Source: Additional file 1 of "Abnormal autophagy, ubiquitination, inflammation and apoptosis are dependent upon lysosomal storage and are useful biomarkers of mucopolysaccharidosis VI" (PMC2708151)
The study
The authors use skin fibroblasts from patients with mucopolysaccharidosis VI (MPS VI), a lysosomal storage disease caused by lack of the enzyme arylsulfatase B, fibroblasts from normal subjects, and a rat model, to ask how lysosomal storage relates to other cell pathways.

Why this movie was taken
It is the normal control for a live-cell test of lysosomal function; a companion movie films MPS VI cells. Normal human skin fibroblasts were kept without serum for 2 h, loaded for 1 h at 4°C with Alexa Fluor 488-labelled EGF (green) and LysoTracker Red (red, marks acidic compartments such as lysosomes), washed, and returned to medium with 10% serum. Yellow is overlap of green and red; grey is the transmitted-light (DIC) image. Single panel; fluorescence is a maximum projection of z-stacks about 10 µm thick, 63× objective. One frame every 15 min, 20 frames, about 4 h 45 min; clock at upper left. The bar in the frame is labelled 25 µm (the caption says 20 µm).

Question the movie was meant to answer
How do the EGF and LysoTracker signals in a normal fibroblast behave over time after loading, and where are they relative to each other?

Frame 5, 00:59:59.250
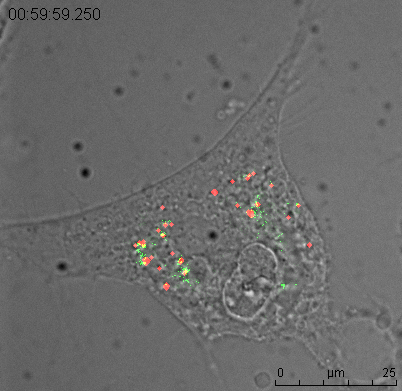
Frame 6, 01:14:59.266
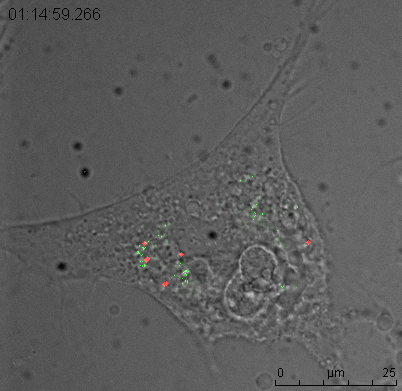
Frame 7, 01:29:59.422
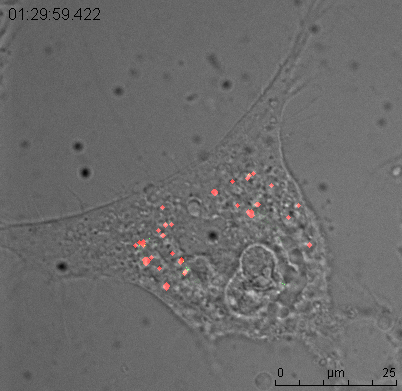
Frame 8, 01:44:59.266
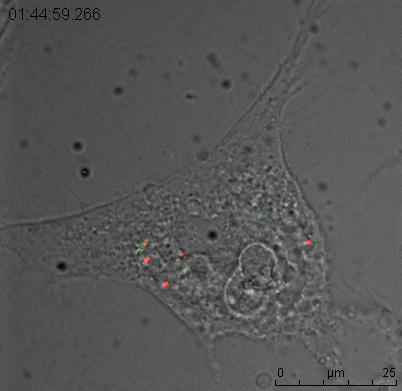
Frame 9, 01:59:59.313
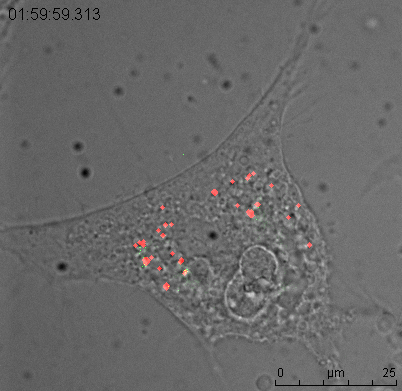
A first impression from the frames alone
LysoTracker layer alternates between exact copies of the 30 min and 45 min patterns. Seen: about 23 spots appear in odd frames and five in even frames. Each set repeats its earlier positions and shapes exactly, while granules in transmitted light rearrange and EGF keeps falling. Inference: this is replayed data from export or time-point assembly, because living acidic vesicles would not return to identical pixels for over 3 h. Any colocalisation or acidity reading between 1 h and 4 h 15 min is therefore unsupported. An oscillation in lysosomal pH is the tempting biological reading, but the exact repeats argue against it.

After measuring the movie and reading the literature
Lysosome layer is two images replayed
In this control movie, 16 of 20 frames carry one of just two red lysosome images, shown in turn over a cell that keeps changing, so from 1 h to 4 h 15 min the red layer says nothing about the lysosomes.

What cannot be tested comes first: without the raw stacks, the cause of this fault cannot be known. That it exists can be.

A normal fibroblast was loaded with labelled EGF and LysoTracker to see where EGF goes relative to acidic compartments. The first reader saw the red spots alternate between a many-spot and a few-spot pattern and suspected replayed data.

The pixels agree. In 16 of 20 frames (3-18) the red layer is one of two masks, 545 or 85 pixels, strictly in turn. Of 190 frame pairs 56 are identical, every same-parity pair in that range, and none outside it. A planted one-pixel shift changes 310 pixels, so the test is sensitive. The other layers are not replayed: inside the red mask only 4-7% of grey values match two frames back, and no two green patterns overlap by more than 0.52.

In all 18 frames from frame 3 on, and in neither of the first two, red objects are built from a 13-pixel diamond, the mark of a filter or stamp. Red is fully clipped, so brightness carries no information.

The MPS VI movie has one identical red pair of 666 (frames 19 and 20) and no alternation; next highest overlap is 0.77. The fault is thus present once there, in a lesser form.

Some measurements are less tidy. EGF is not strictly falling: faint green rises again late (24-86 pixels in frames 10-14, 935 in frame 20). Transmitted-light similarity goes up and down, so focus contributes. Frame 3 matches frame 2 vesicles (68% against 10.5% when shifted, maximum 36%), but frame 4 does not pass the same test (45%, shifted maximum 53%), so which frames are original is inference.

Oscillating acidity cannot give 56 exact repeats. Codec reuse is unlikely, with 0 of 2400 blocks unchanged in each of three frames. Hot pixels or an immobile cell would not alternate.

The paper cites both movies for slower EGF delivery to lysosomes and degradation in MPS VI, and the passages read mention none of this. Figure 1F shows EGF without LysoTracker, so EGF clearance does not rest on the red layer. What falls is narrower: in this movie, statements about LysoTracker or its overlap with EGF from 1 h to 4 h 15 min. Duplication as a class is known (PMC4941872), where simple duplication is judged most likely honest error; nothing here speaks to intent. This is an artefact, not biology.

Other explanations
1. Oscillating lysosomal acidity, 30 min period (<1%). For: red area alternates 545/85 px over 8 cycles. Against: 56 exact pairs; the even set is not a dim subset of the odd set (overlap 0.08); outlines ignore DIC change and drift.
2. Fixed-pattern or hot-pixel signal through a despeckling filter (about 1%). For: constant positions, diamond shapes; frame 4 spots are not shown to match frame 2. Against: two alternating sets; neither set is present whole in frames 19-20; spots lie inside the cell; frame 3 spots match frame 2.
3. Video codec reuse (about 1%). Against: 0 of 2400 8x8 blocks are unchanged at lag 2 in each of 3 frames tested (5, 11, 17), and there is no 8-pixel blockiness; background is pure grey. The codec itself could not be inspected.
4. Immobile vesicles in a fixed or dead cell (<1%). For: DIC similarity is fairly high between some neighbouring frames (0.8-0.89). Against: immobility would not alternate two masks, and EGF and DIC change.

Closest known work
PMC4941872 (opened by passages): defines simple duplication, repositioning and alteration of images in papers (782 problematic papers), and says that simple duplication is most likely honest error. Same: an identical image presented as independent data. Differs: it classifies duplicated figure panels, not one colour channel repeated through a movie. PMC8205096 (opened by passages): lysosomal pH remarkably stable over days by a ratiometric probe; same compartment, different cells and probe; it speaks against an oscillation. PMC5654966 (not opened, abstract): pH oscillations in yeast; different organism and compartment. PMC9562898 (not opened, abstract): delayed EGFR degradation in DM1 fibroblasts; concerns EGF only. No correction of the source paper found (open literature only). What is left as new is only that this particular movie is affected.

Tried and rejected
Threshold dependence (exact at 15-40). Drift as the cause (up to 0.65 px in frame 4; red does not move; planted 1 px shift is detected). Whole-frame replay (green and grey not replayed). Codec block reuse (0 of 2400 blocks in 3 frames). Even set as a dim subset of the odd (overlap 0.08). Frame 3 as a diamond opening of frame 2 (369 of 545 px shared). Intensity comparison (impossible, clipped). Frame 4 as real signal: not supported. A strictly falling EGF signal: not so after about 2 h 15 min.

